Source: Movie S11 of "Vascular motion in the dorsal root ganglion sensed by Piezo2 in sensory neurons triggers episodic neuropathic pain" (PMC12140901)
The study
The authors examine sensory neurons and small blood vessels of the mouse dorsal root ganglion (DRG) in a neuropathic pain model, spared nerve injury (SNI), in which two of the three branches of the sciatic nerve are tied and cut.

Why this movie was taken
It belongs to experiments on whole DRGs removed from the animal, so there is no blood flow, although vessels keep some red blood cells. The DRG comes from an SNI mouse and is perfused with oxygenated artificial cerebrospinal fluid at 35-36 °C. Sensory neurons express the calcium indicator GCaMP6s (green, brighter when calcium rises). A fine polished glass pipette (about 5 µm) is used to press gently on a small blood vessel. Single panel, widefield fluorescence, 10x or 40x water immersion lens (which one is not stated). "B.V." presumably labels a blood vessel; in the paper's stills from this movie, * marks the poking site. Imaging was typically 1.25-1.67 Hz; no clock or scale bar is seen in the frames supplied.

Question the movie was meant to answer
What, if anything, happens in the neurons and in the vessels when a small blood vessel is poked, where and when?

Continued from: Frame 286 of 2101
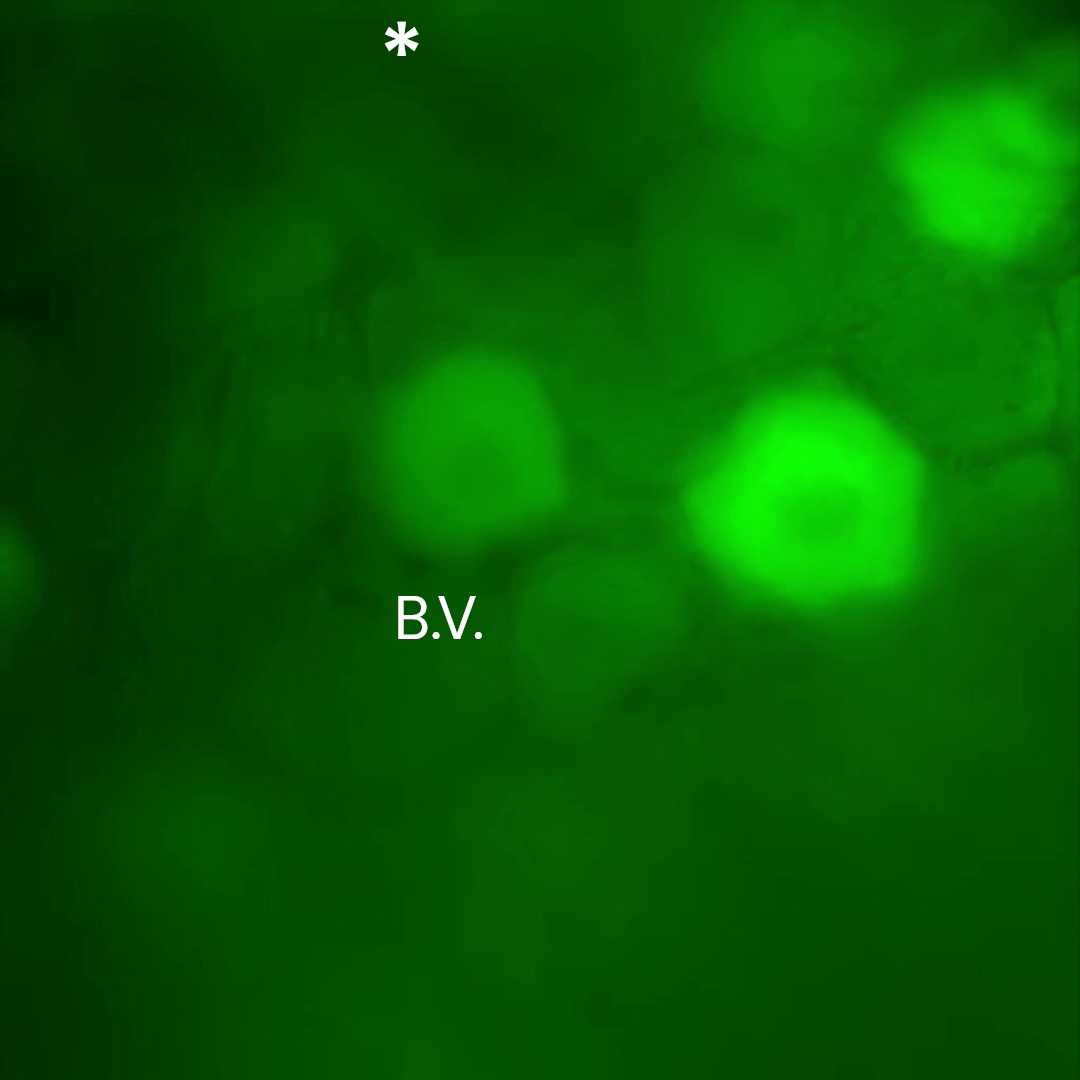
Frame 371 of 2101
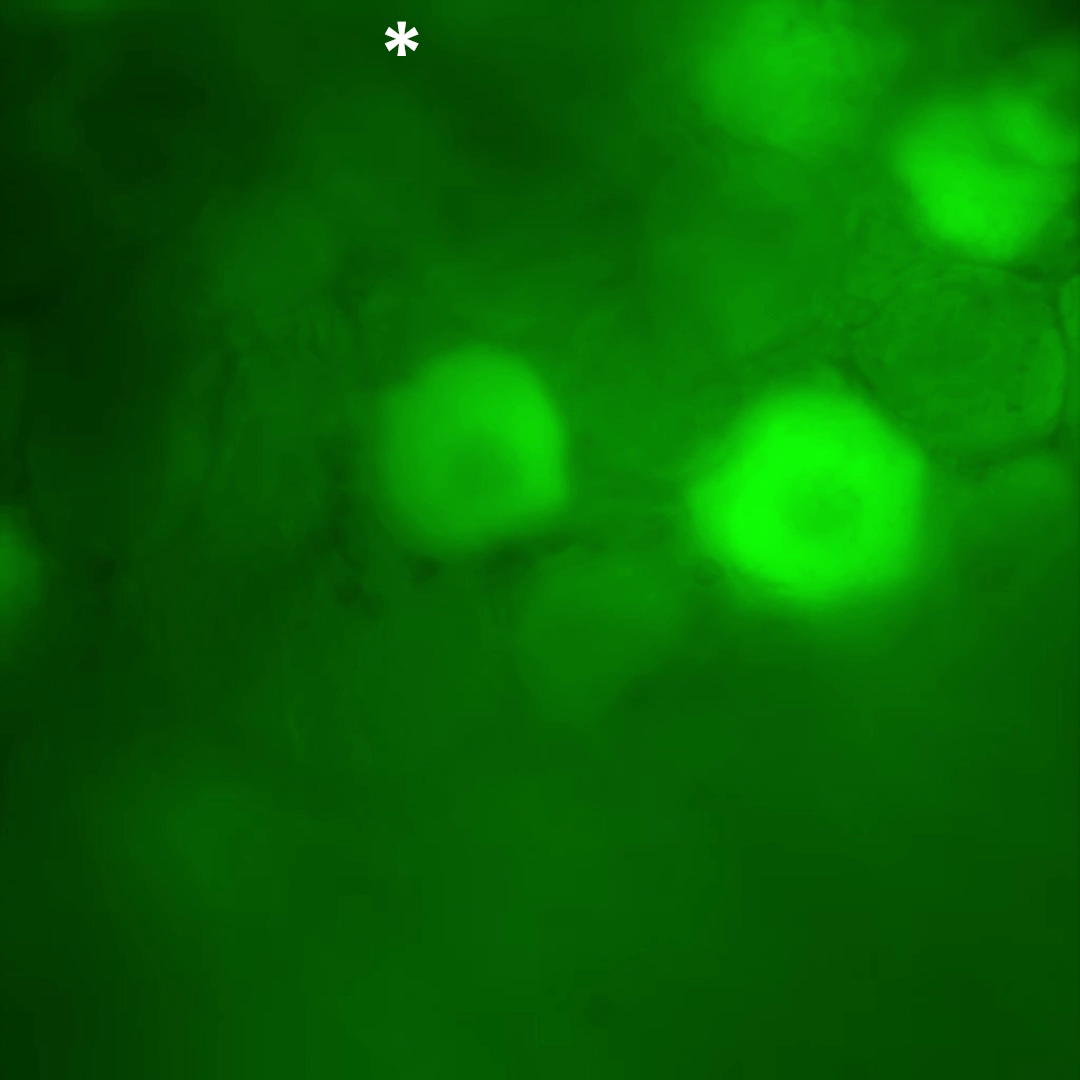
Two neurons gain calcium one after the other, the first change here that outruns the shared ones. The blurred soma beside the edge cell leads: its GCaMP6s climbs by about a quarter between frames 289 and 371, staying soft-edged, which sharpening alone explains poorly. The paler soma holds steady to frame 329, then rises by about a sixth, chiefly in the cytoplasm around its dim, probably nuclear interior. Both stay in place. Each recorded image is held for six frames, so the lag is about seven images, or 4-6 s at the stated imaging rates if none were dropped. Separate spiking, or a local signal reaching them in turn, would give such a lag better than one common stimulus.

Part of the later rise is shared: the haze and even the darkest cell-poor region step up around frames 341 to 357, as an illumination change would do, though by far fewer grey levels than these two cells. The focal plane has also shifted slightly, because the large dim soma's outline sharpens. The brightest soma is near saturation and could hide a rise. The sequence begins roughly 10 s after the ganglion's recoil, but I see no pipette contact, so spontaneous activity after injury remains possible.

Dark specks below the paler soma are probably red cells retained in a vessel. No constriction is evident.

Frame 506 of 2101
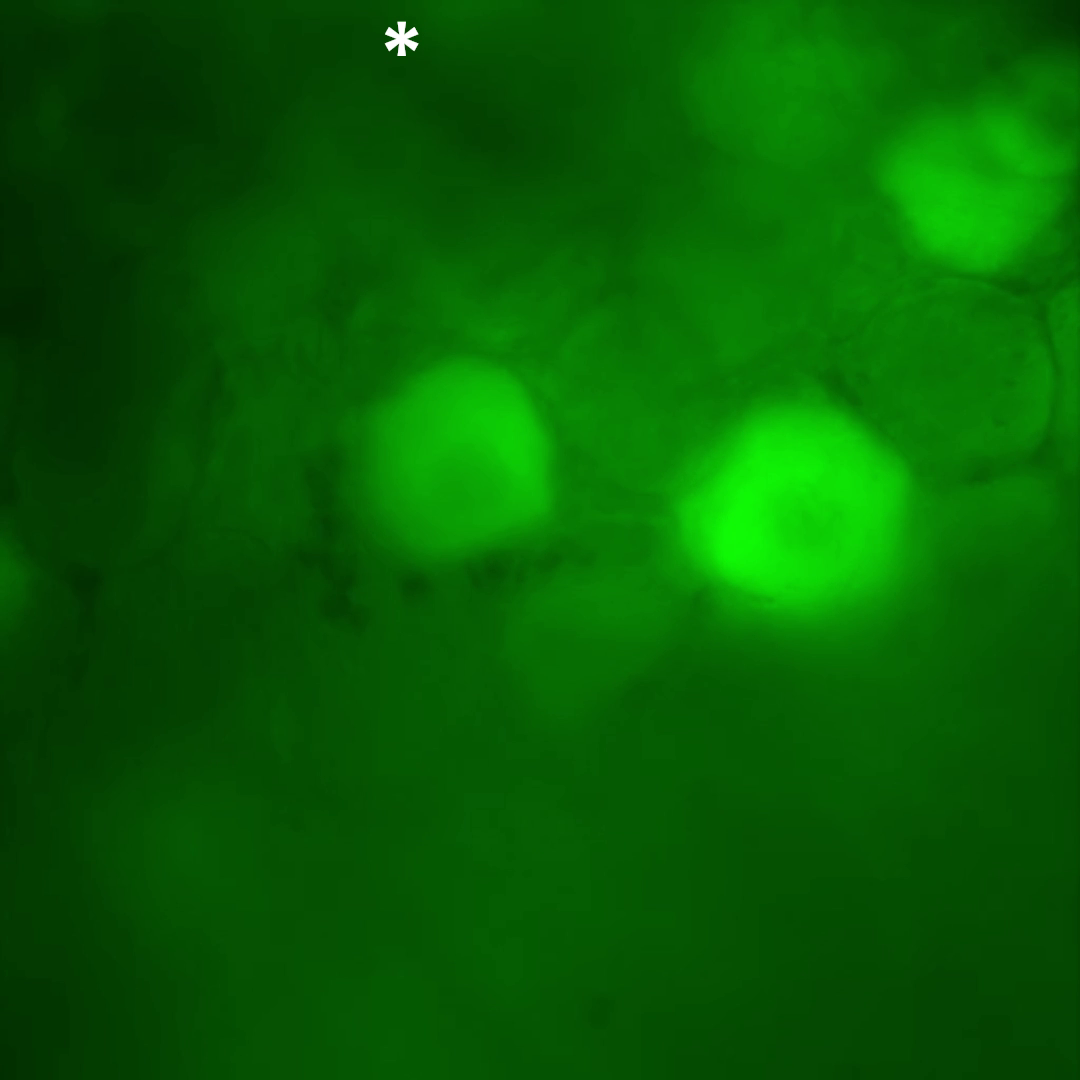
The two neurons that brightened in turn now part ways, as expected if each has its own calcium transient. The blurred soma beside the edge cell passes its peak near frame 377 and falls steadily to frame 506, losing about a quarter of its GCaMP6s signal, whereas the haze loses only a few per cent. Its fall begins well before a small slide of the whole ganglion at about frames 425 to 445, of a tenth of a cell diameter, and continues after the tissue has settled, so calcium extrusion after spiking explains it better than depth. The paler soma, by contrast, keeps climbing to about frame 433 and then eases back by 506 to near its level at frame 371. Its rise and early fall take about 30 images, or roughly 20 s if none were dropped, which is slow enough for a sustained run of spikes rather than a single burst.

The slide brings out the dark specks below the paler soma, which now form a clearer row extending past it. This strengthens the reading of red cells retained in a small vessel, but its walls remain unresolved. I see neither pipette contact nor constriction.

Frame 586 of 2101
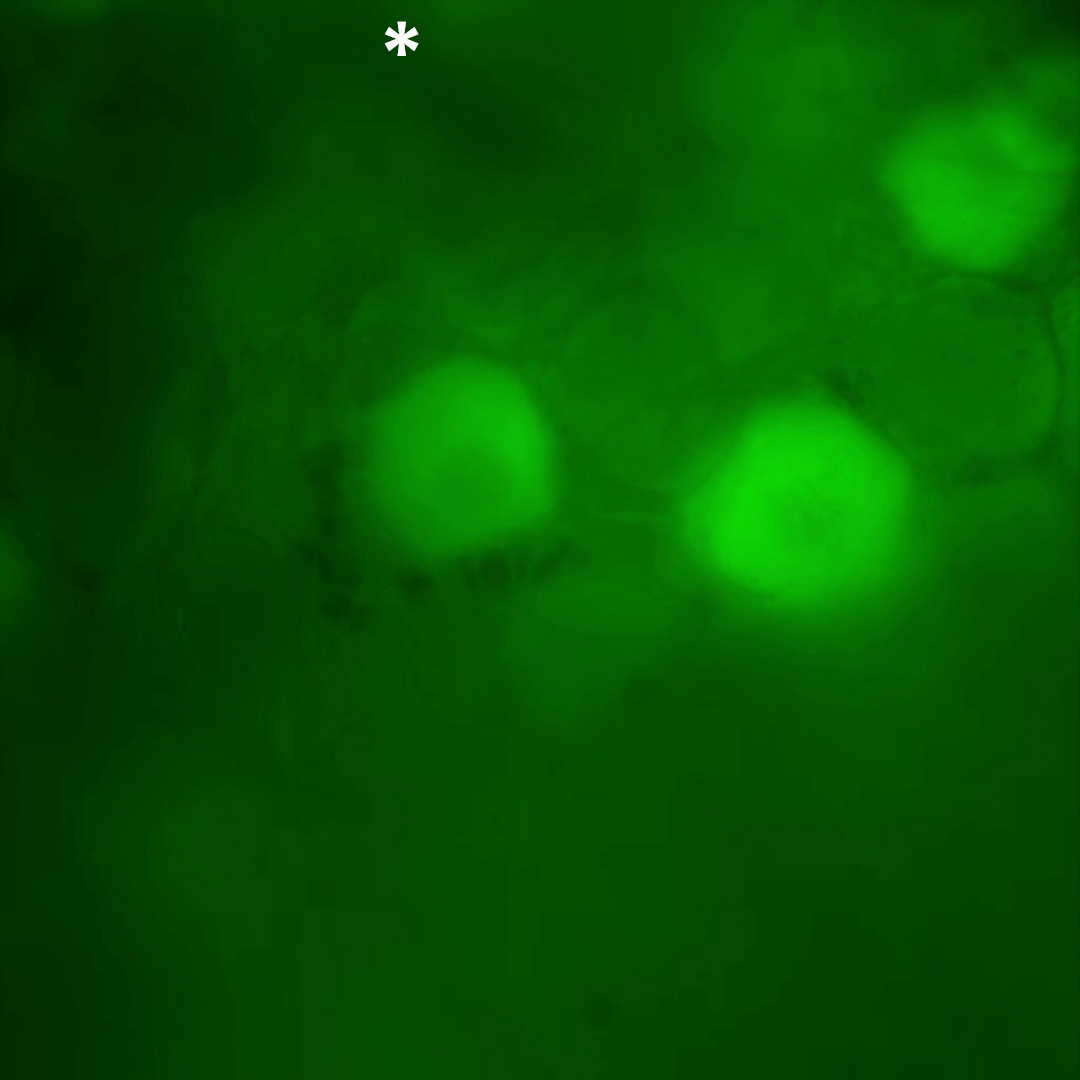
The neurons are quiet over this interval: none shows a burst, and GCaMP6s falls by roughly a tenth in all of them. The brightest soma, the paler soma and the edge cell dim together with the background haze and the darkest cell-poor region, nearly all of it in a few steps before about frame 549, while staying in place. Calcium extrusion after spiking should follow each cell's own timing and spare the cell-poor region. Indicator bleaching would be smooth rather than stepped, so a fall in illumination or display gain is more likely. The paler soma's remaining signal therefore gives no evidence of continuing spiking. The fade also takes the brightest soma further below the detector's ceiling, so a later calcium rise there should be easier to see.

The row of dark specks below the paler soma becomes a little clearer while the large dim soma's outline softens, suggesting a slight focal shift. The specks keep their positions, as expected for red cells retained without flow. No pipette contact or vessel constriction is evident.

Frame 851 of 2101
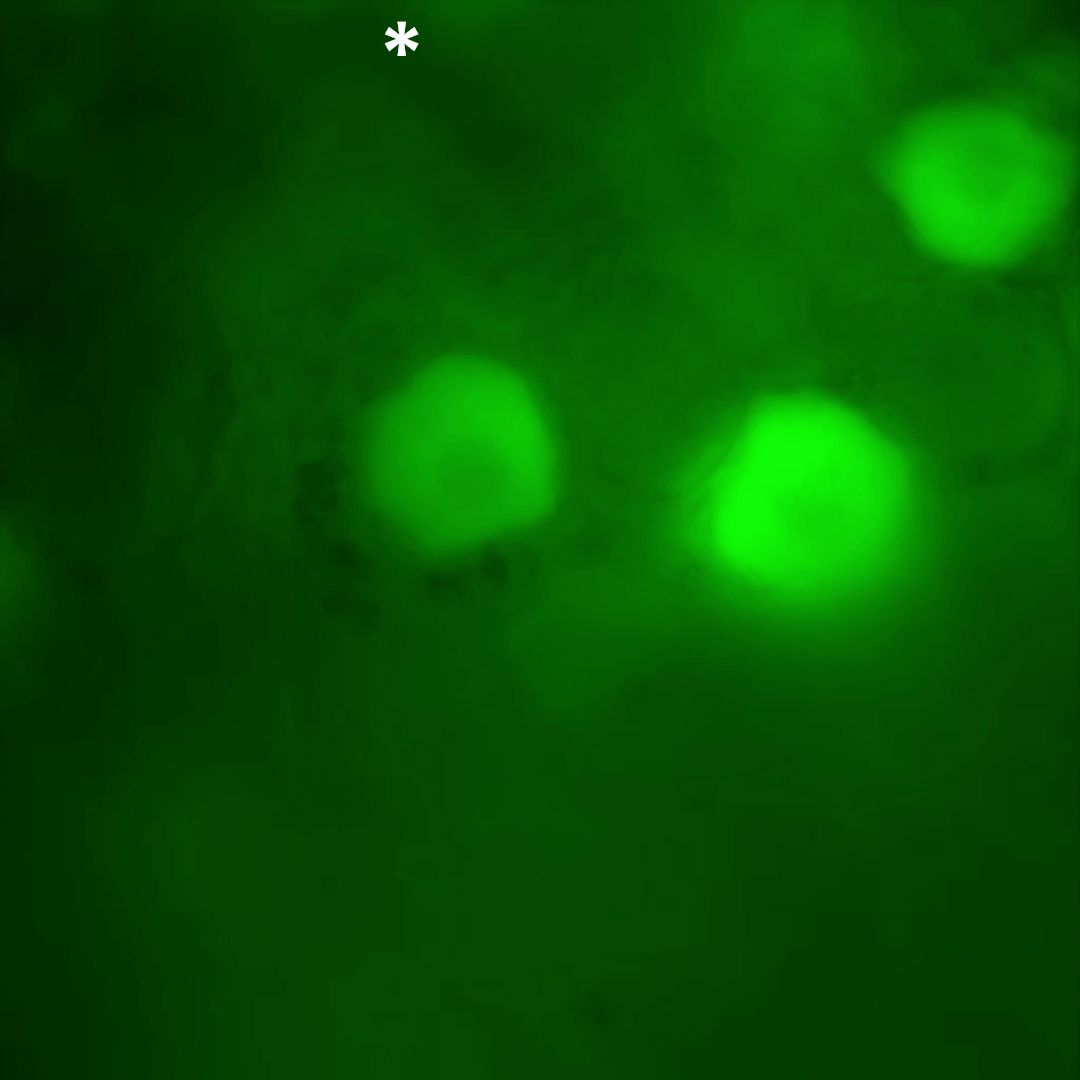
The brightest neuron probably gains calcium at the end of this interval, with the edge cell following more weakly. Up to about frame 719, the edge cell becomes a rounder profile around its probable nucleus, while its overlapping neighbour and the large dim soma's outline fade, as expected if the tissue or focal plane is moving in depth.

The later rise is harder to explain that way. From frame 821 GCaMP6s in the brightest soma climbs by about a tenth within roughly five images, or 3-4 s at the stated rates if none were dropped, and holds to 851. The edge cell and paler soma gain less, and their borders and positions barely change. The haze and the darkest region step up at the same time, so illumination contributes. In grey levels, though, the brightest soma gains about five times as much as the haze and the edge cell about three times. Spikes opening calcium channels in these cells would add such an unequal excess.

The red-cell row below the paler soma breaks up into softer clumps, probably through defocus. I see no pipette contact or vessel constriction, so the rise cannot be tied to a poke.

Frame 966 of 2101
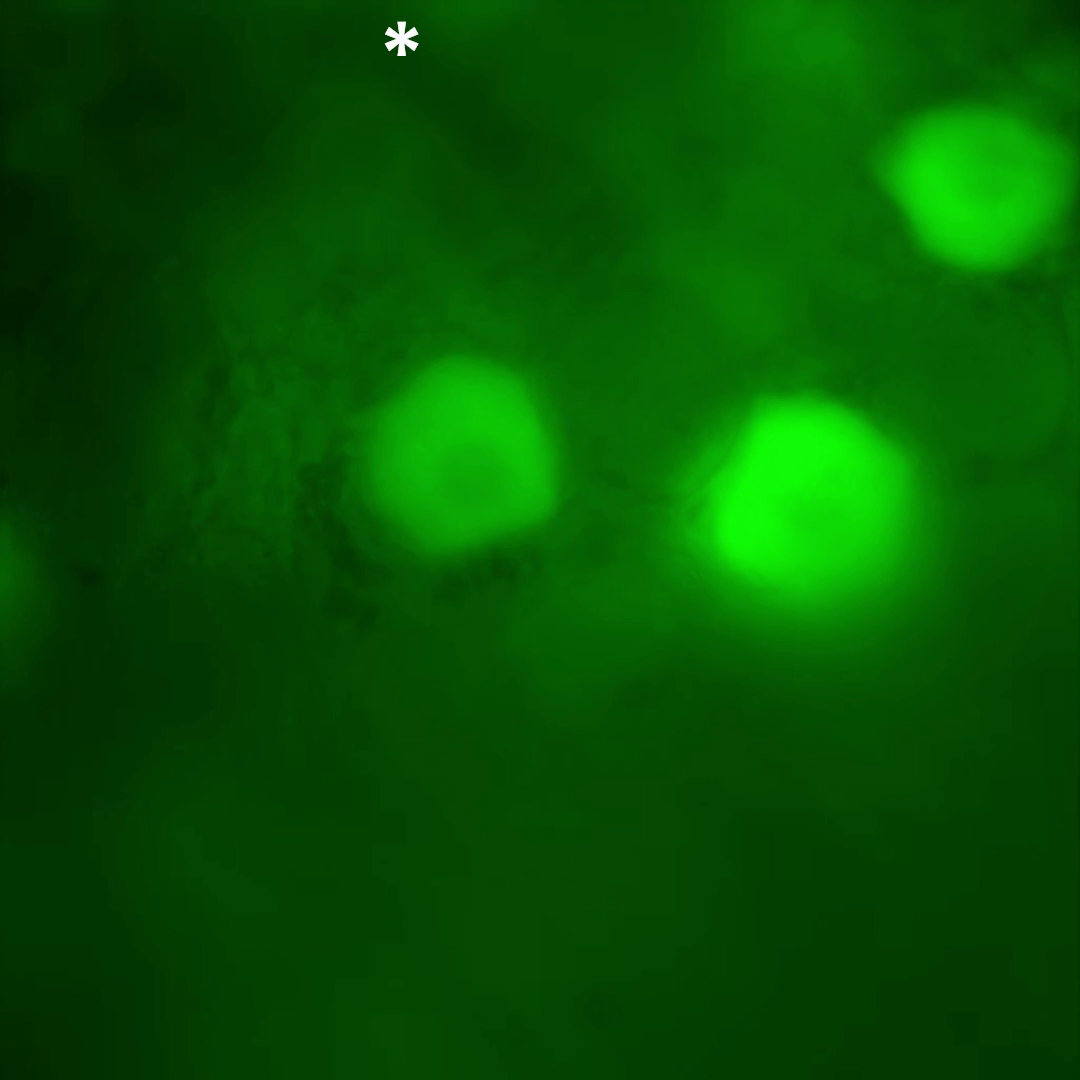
The brightest neuron keeps its calcium gain while the haze that rose with it falls back. Between frames 865 and 905 the haze, the darkest region and the paler soma return toward their earlier levels, yet GCaMP6s in the brightest soma stays about a tenth above where it stood before its rise, and the edge cell keeps most of its gain. This strengthens calcium entry over illumination in those two cells, though the brightest is again near the detector's ceiling.

A second change follows between frames 937 and 953, over about three images. The finely streaked patch on the far side of the paler soma brightens by about a quarter and the paler soma by about a tenth, both in excess of another small step in the haze. The added light is a broad glow, wider than a soma, centred between the patch and the paler cell, so it probably comes from a neuron below the focal plane, with any rise in the paler soma itself uncertain. The streaks, perhaps connective tissue, satellite glia or small vessels, show better because they are lit from behind, while the red-cell clumps soften. The edge cell climbs gradually on its own schedule. The somata barely move sideways, and I see no pipette contact or vessel constriction.

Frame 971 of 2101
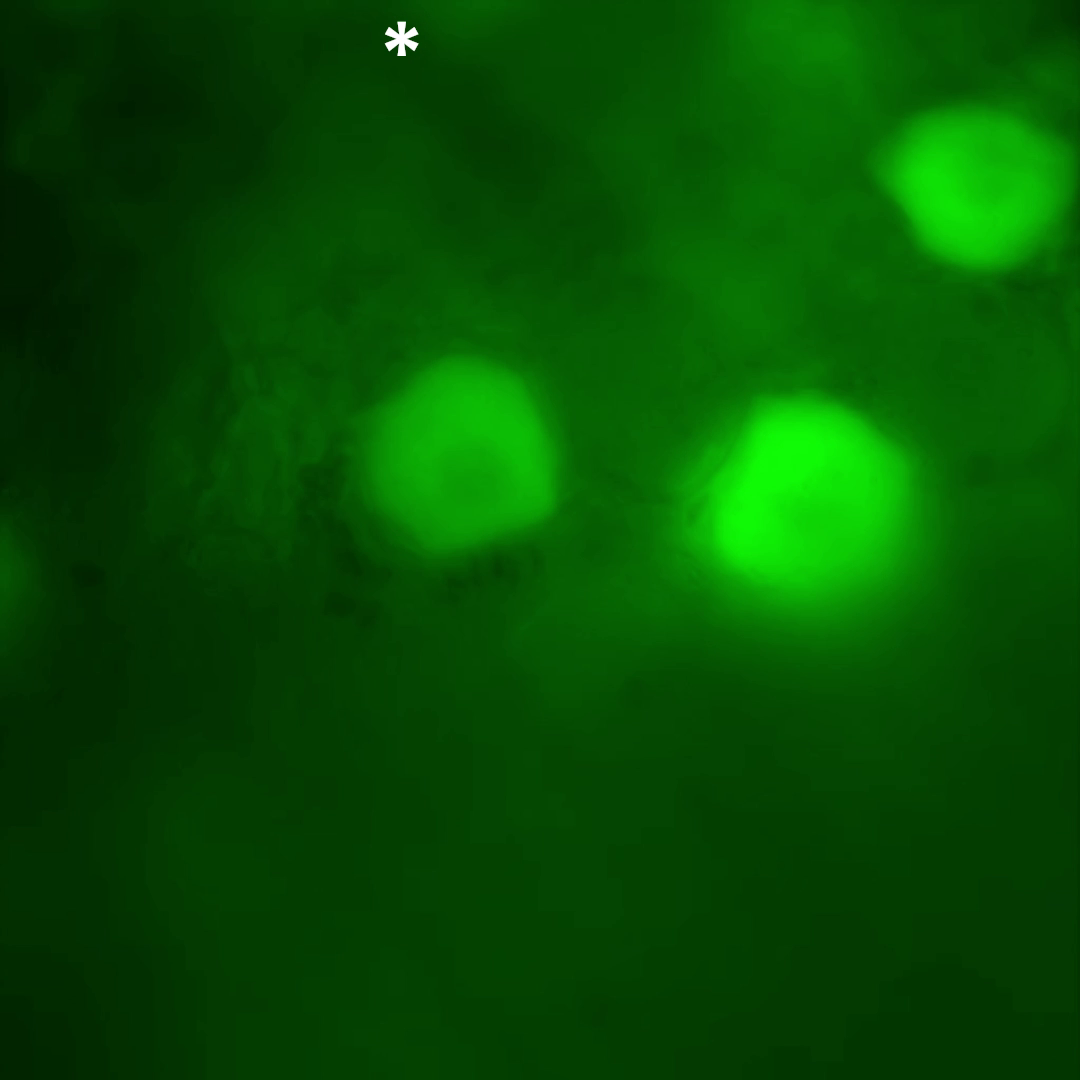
The neurons stay at rest over this short interval, with no calcium response. GCaMP6s holds nearly level in the brightest soma and the edge cell and dips very slightly in the paler soma, together with the surrounding haze. A dip this small and shared is more likely a slight change in focus or illumination than calcium leaving one cell.

The one clear change is in the tissue beside the paler soma: between frames 966 and 967 the streaked patch alters its fine texture and the clumps of probable retained red cells become crisper, then stay so at 971. The clumps and somata keep their positions, so the vessel has not been pushed aside, narrowed or refilled. A small depth shift could do this, though a one-frame step in such faint texture may be partly video compression. The patch is therefore too unreliable to assign to a cell type or to read as wall movement, and pipette contact is still not evident.

